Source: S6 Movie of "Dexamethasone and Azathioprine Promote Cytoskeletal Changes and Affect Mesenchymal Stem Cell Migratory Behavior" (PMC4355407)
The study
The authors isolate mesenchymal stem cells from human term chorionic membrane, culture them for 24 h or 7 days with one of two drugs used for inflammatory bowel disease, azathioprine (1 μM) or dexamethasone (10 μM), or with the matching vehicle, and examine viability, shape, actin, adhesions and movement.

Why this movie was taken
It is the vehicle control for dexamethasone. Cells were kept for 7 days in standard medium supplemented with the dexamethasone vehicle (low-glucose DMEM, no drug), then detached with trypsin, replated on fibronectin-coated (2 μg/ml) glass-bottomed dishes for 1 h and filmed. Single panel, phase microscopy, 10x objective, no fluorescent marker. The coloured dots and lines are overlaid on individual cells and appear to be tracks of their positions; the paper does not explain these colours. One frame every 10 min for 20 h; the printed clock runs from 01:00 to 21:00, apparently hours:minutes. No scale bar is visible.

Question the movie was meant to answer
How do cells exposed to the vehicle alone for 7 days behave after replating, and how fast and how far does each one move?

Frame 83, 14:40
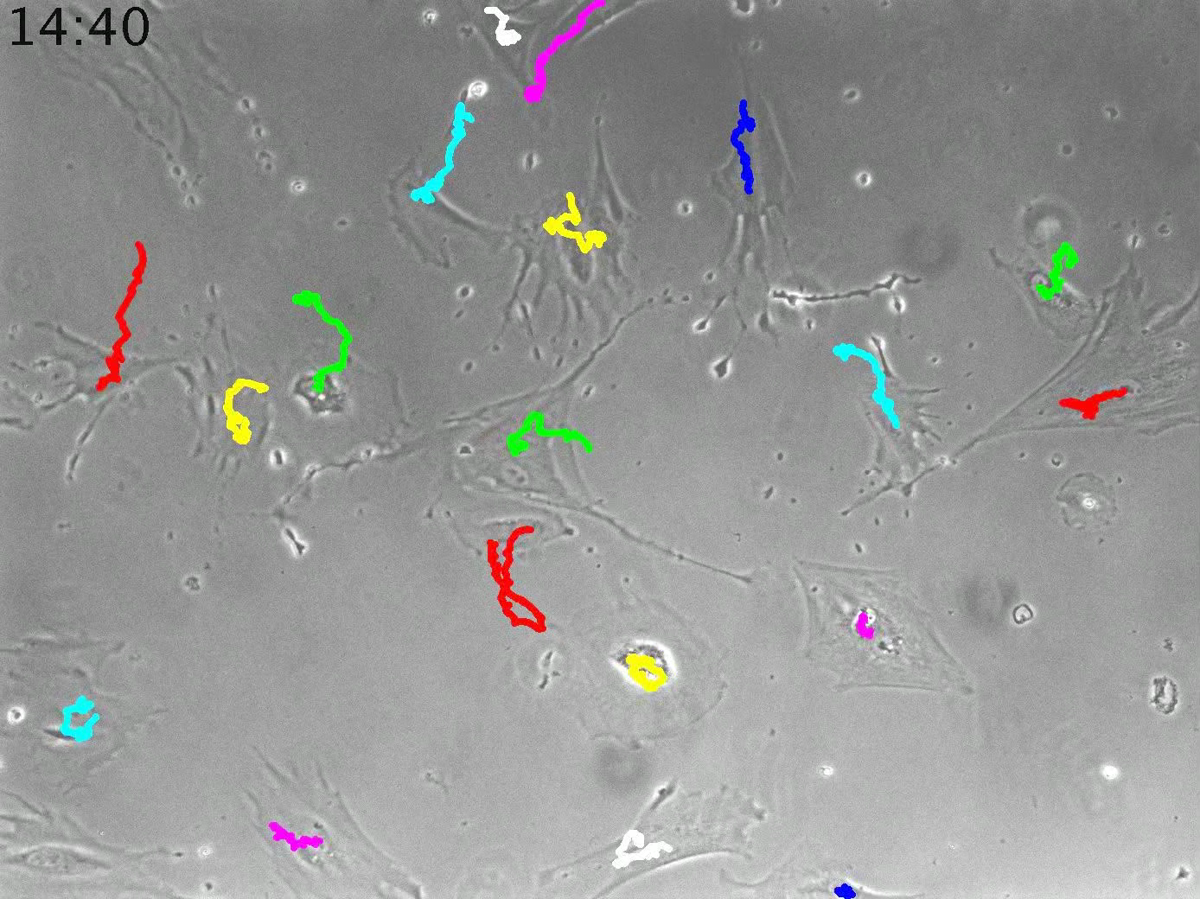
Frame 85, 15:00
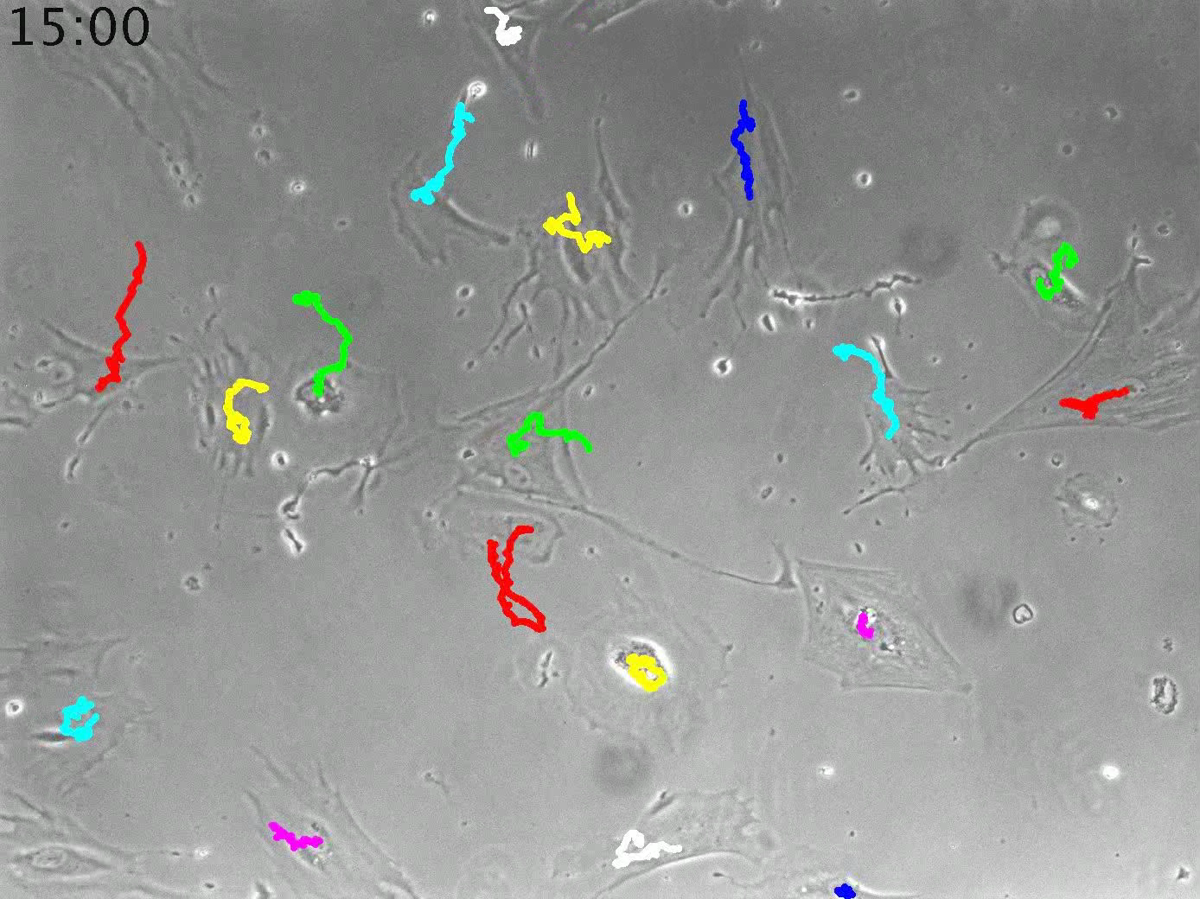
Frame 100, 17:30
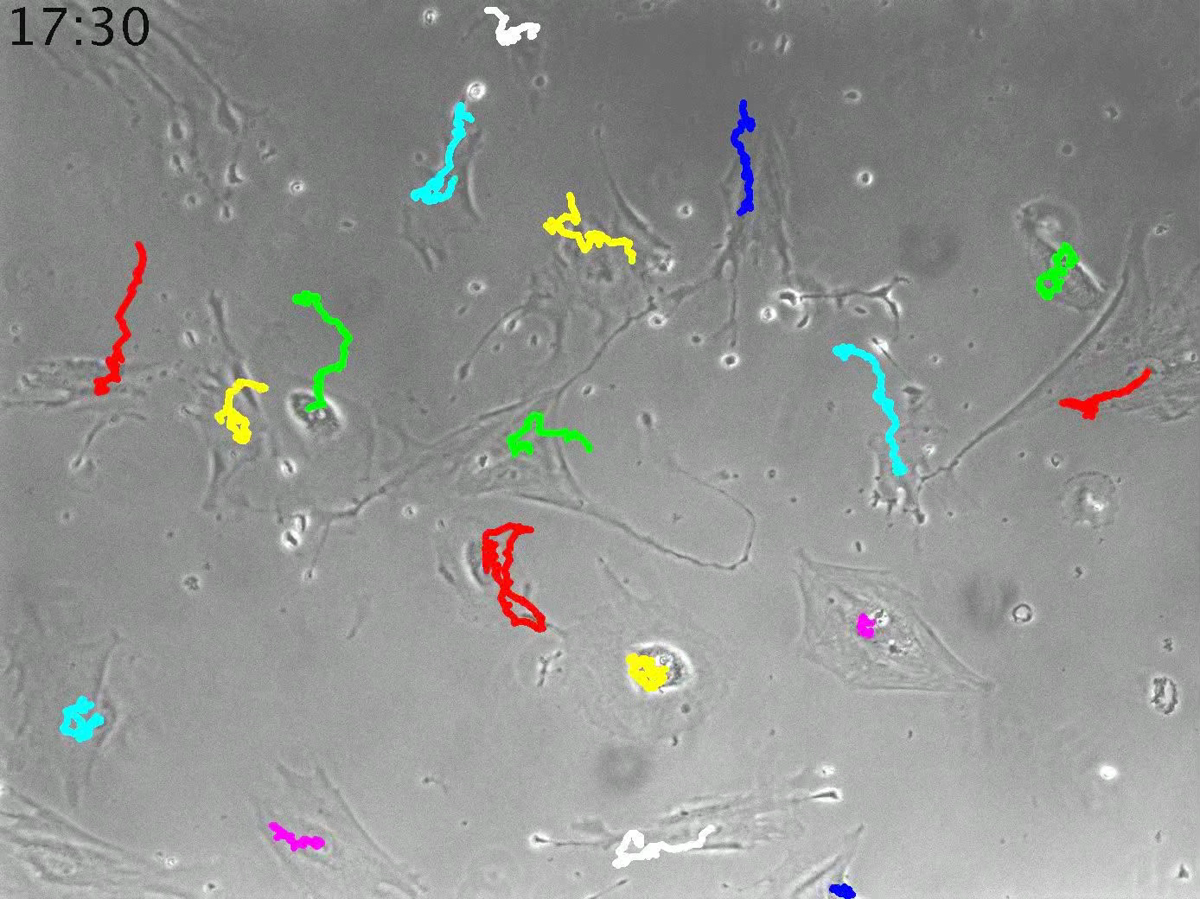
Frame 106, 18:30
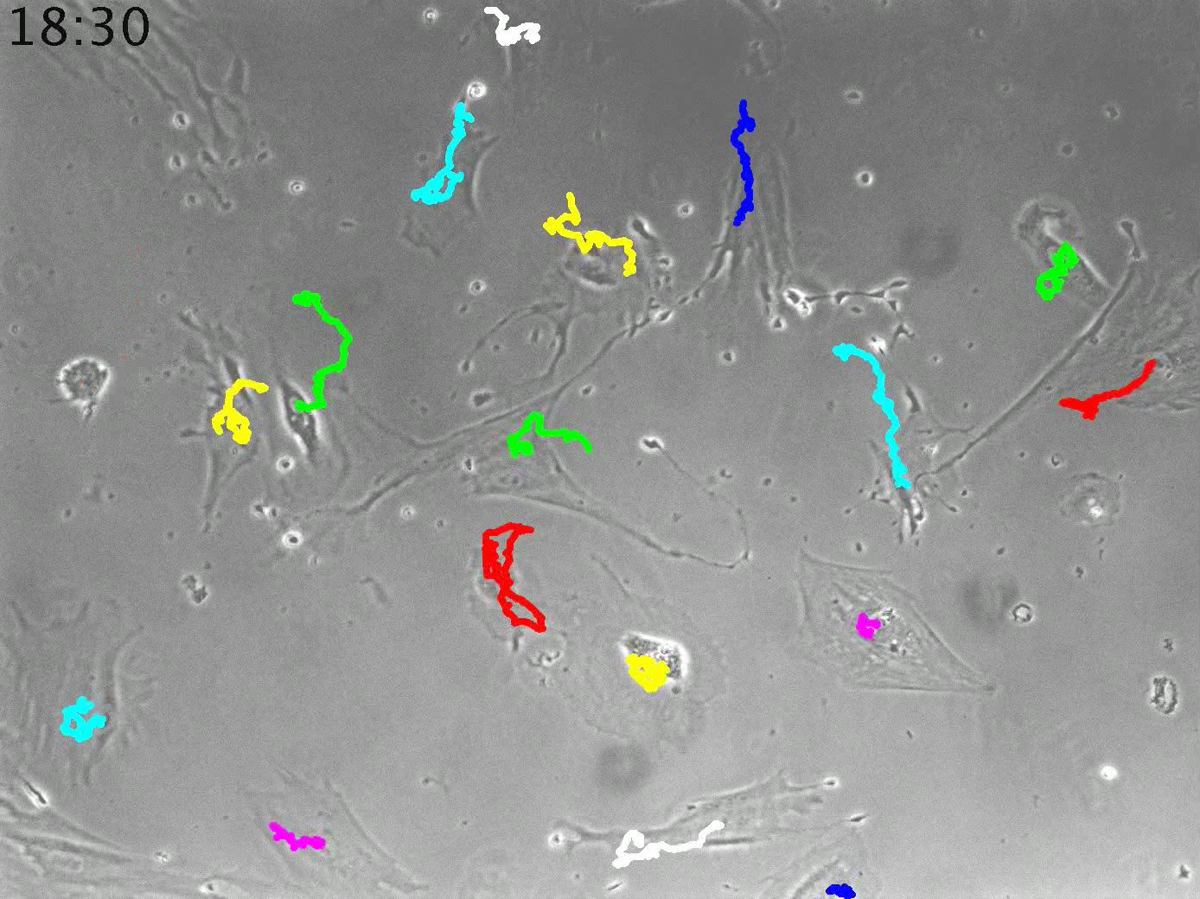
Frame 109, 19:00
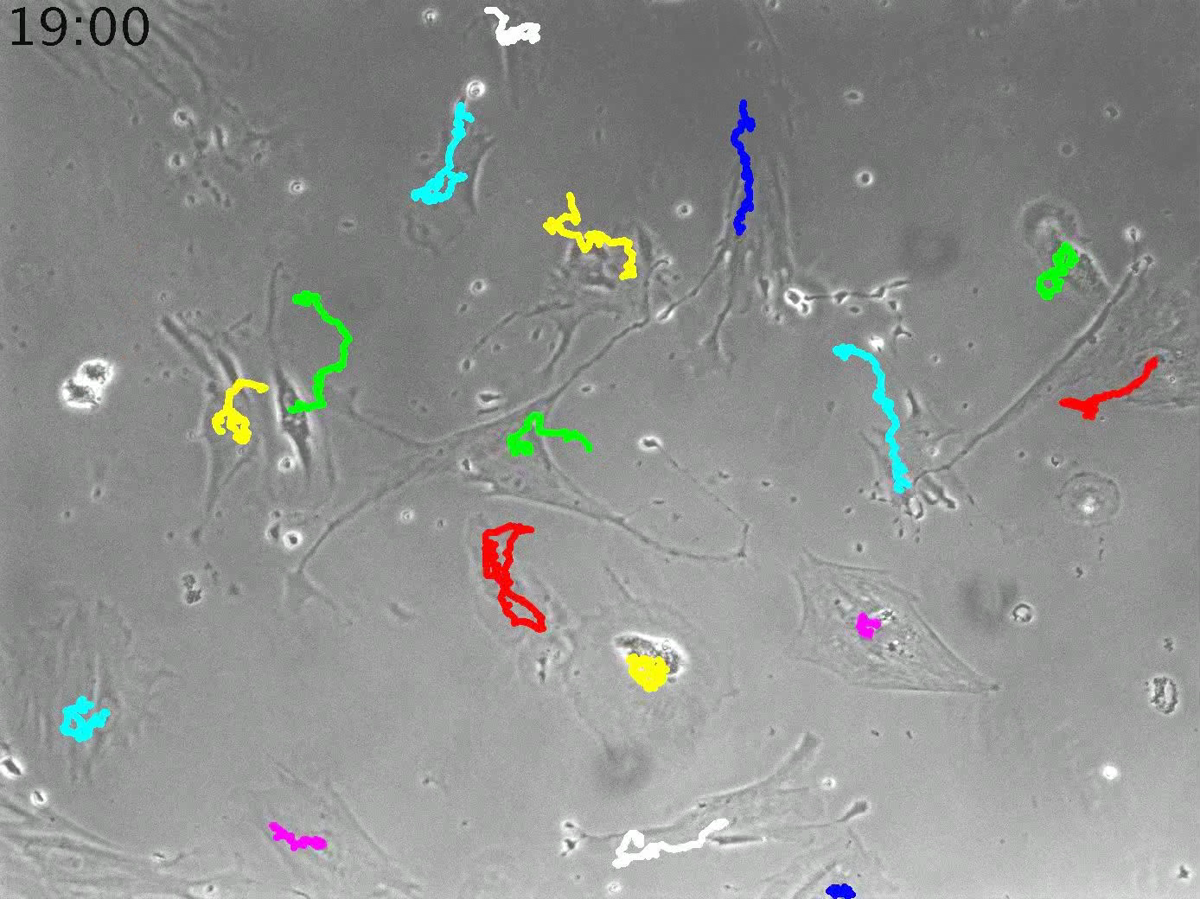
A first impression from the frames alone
A cell process appears to reconnect with a bright ball the cell had left behind, after which the ball fades. Seen: at about 14:40-15:10 a bright round ball lies isolated beyond the upper elongated cell's retracted processes. From about 15:50 to 18:00 a thin process runs from the cell to the ball. By 18:30 the ball is dimmer, and by about 19:00-19:10 a process with a fan-shaped tip occupies roughly that area and the ball is no longer evident. Inference: the cell may regrow along a leftover fibre or adhesive trail and take the ball back, or the ball was tethered all along by a thread too thin to see. Recovery of shed cytoplasm would change the meaning of these fragments, from loss to reversible storage.

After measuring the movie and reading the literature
Cell re-spreads over a tethered blob it retracted
One bright ball that looked abandoned was the collapsed tip of a cell's own extension, still on a hair-thin thread, and it vanished about four hours later as a thin sheet appeared to spread over that spot.

No test of membrane or cytoplasm continuity can be made from this film, so return of the ball's content is untested. What follows rests on one measured ball, plus hand-picked examples.

The first reader thought a cell had abandoned a bright ball, rebuilt a connection and perhaps taken it back. The sequence is real, but this ball was probably never abandoned. At 14:10-14:20 a process of the upper elongated cell ends in a flat fan, which rounds up into the ball within about 20 minutes. A thin thread joins it to the process. Its contrast exceeds all parallel control lines in 11 of 11 frames from 14:30 to 16:10. One weakness: at 14:50 the last quarter of the thread is undetected. The thickening around 15:40-16:00, which looks like a new process arriving, is a change in an existing link. The ball then creeps about 11 pixels, mostly toward the cell, while five of five debris particles move two pixels or less.

The ball is lost at 18:30-18:40, earlier than reported: its halo falls from 179 to 80 to 4 pixels. A faint sheet, near the noise, is visible then, and a smaller ball beside it goes one frame earlier. A speck remains. The fan at 19:10 is a later process, which rounds into a fresh ball. By eye, the same cell did something similar earlier.

In untreated cells (S4), one clear event shows a ball on a straight thread for nearly nine hours until a sheet runs down the thread and covers it. S5 has one moderate event. Thus two of four other movies repeat it. The dexamethasone movie (S10) does not repeat it cleanly: there a rounded end loses its visible link for one frame and regains it, which fits reconnection equally well. A second ball in the main movie shows no thread before a process reaches it, although I did not measure it; other tips persist, are withdrawn or move away.

The best account is ordinary protrusion mechanics: a tip collapses on a retraction fibre and is covered when the cell spreads again. Tethering is likely (85%), re-covering by the cell less certain (70%). Fusion, flattening and engulfment cannot be separated.

The passages read and Figs 5 and 7 do not report these events. The nearest opened paper describes lamellipodia cyclically overrunning filopodia. What is left is a small description: an apparent fragment may still be attached.

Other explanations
(1) True severing, then reconnection along a fibre (about 12% for this ball). For: frame 84 gap in the last quarter; sharp thickening of the line at 89-91; S10 frame 80-81; the ball at (447,319), apparently without a thread. Against: line beyond control in 11 of 11 frames. A non-living strand joining two separate pieces cannot be excluded by phase contrast.
(2) The ball detached, floated off or burst at about frame 106 (about 15% for the loss). For: the thread is out of view as the ball dims; specks remain; a ball in S10 does move away. Against: no displaced ball in frames 106-109; neighbour lost one frame earlier; a faint sheet is there.
(3) The sheet covered or engulfed the ball without fusion: not separable from fusion here, and contained in the 70%.
(4) A sheet from another cell took it (about 10%): boundaries are too faint to exclude.
(5) Focus, exposure or compression artefact (about 1%): debris halos unchanged; block compression seen in frame 109 comes after the loss.

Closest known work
Nearest opened: PMC4167701 (Hu 2014; passages read): lamellipodia of rat embryonic fibroblasts on fibronectin cyclically advance and retract, and overrun filopodia shaft adhesions. Same: a sheet returns over a thin anchored extension, in cycles. Different: filopodia adhesions at a spreading edge, no rounded tip blob. Left as new: only the description of a collapsed tip ball on a thread being re-covered after hours in chorionic MSCs.
PMC8257581 (passages read): cells leave long-lived footprints and favour visited areas. Same: return to explored ground. Different: whole-cell scale, deposited matrix, no blob.
PMC11473597 (passages read): migrasomes (about 2 um, hours, at tips or branch points of retraction fibres) and retractosomes (50-250 nm). Same: swelling at a fibre tip. Different: here a fan collapses within about 20 min; identity untested.
PMC7617726 (abstract opening only): migrasomes released or taken up by recipient cells.
Re-spreading along retraction fibres after rounding is known to me from memory only; search a check did not return it, so it is a lead, not a test.

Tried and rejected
Automatic tracking found 54-127 'large, born and ended' tracks per movie in four movies. I inspected 52 strips (42 in a check, 10 first-time S5 strips; at least two main-movie strips were hand-added). Many were nuclear granules, bright cell edges or pieces under the track overlay, so the tracker is too impure for a rate, and the examples are selected. First tracker run gave no output; the second was cut off by the output limit. No mass balance: halos saturate at 255 and phase intensity is not mass. No physical sizes: no scale bar. Searches for fragment re-fusion, MSC fragment re-uptake and retraction-fibre re-spreading returned nothing closer; 8 searches are not proof of absence.

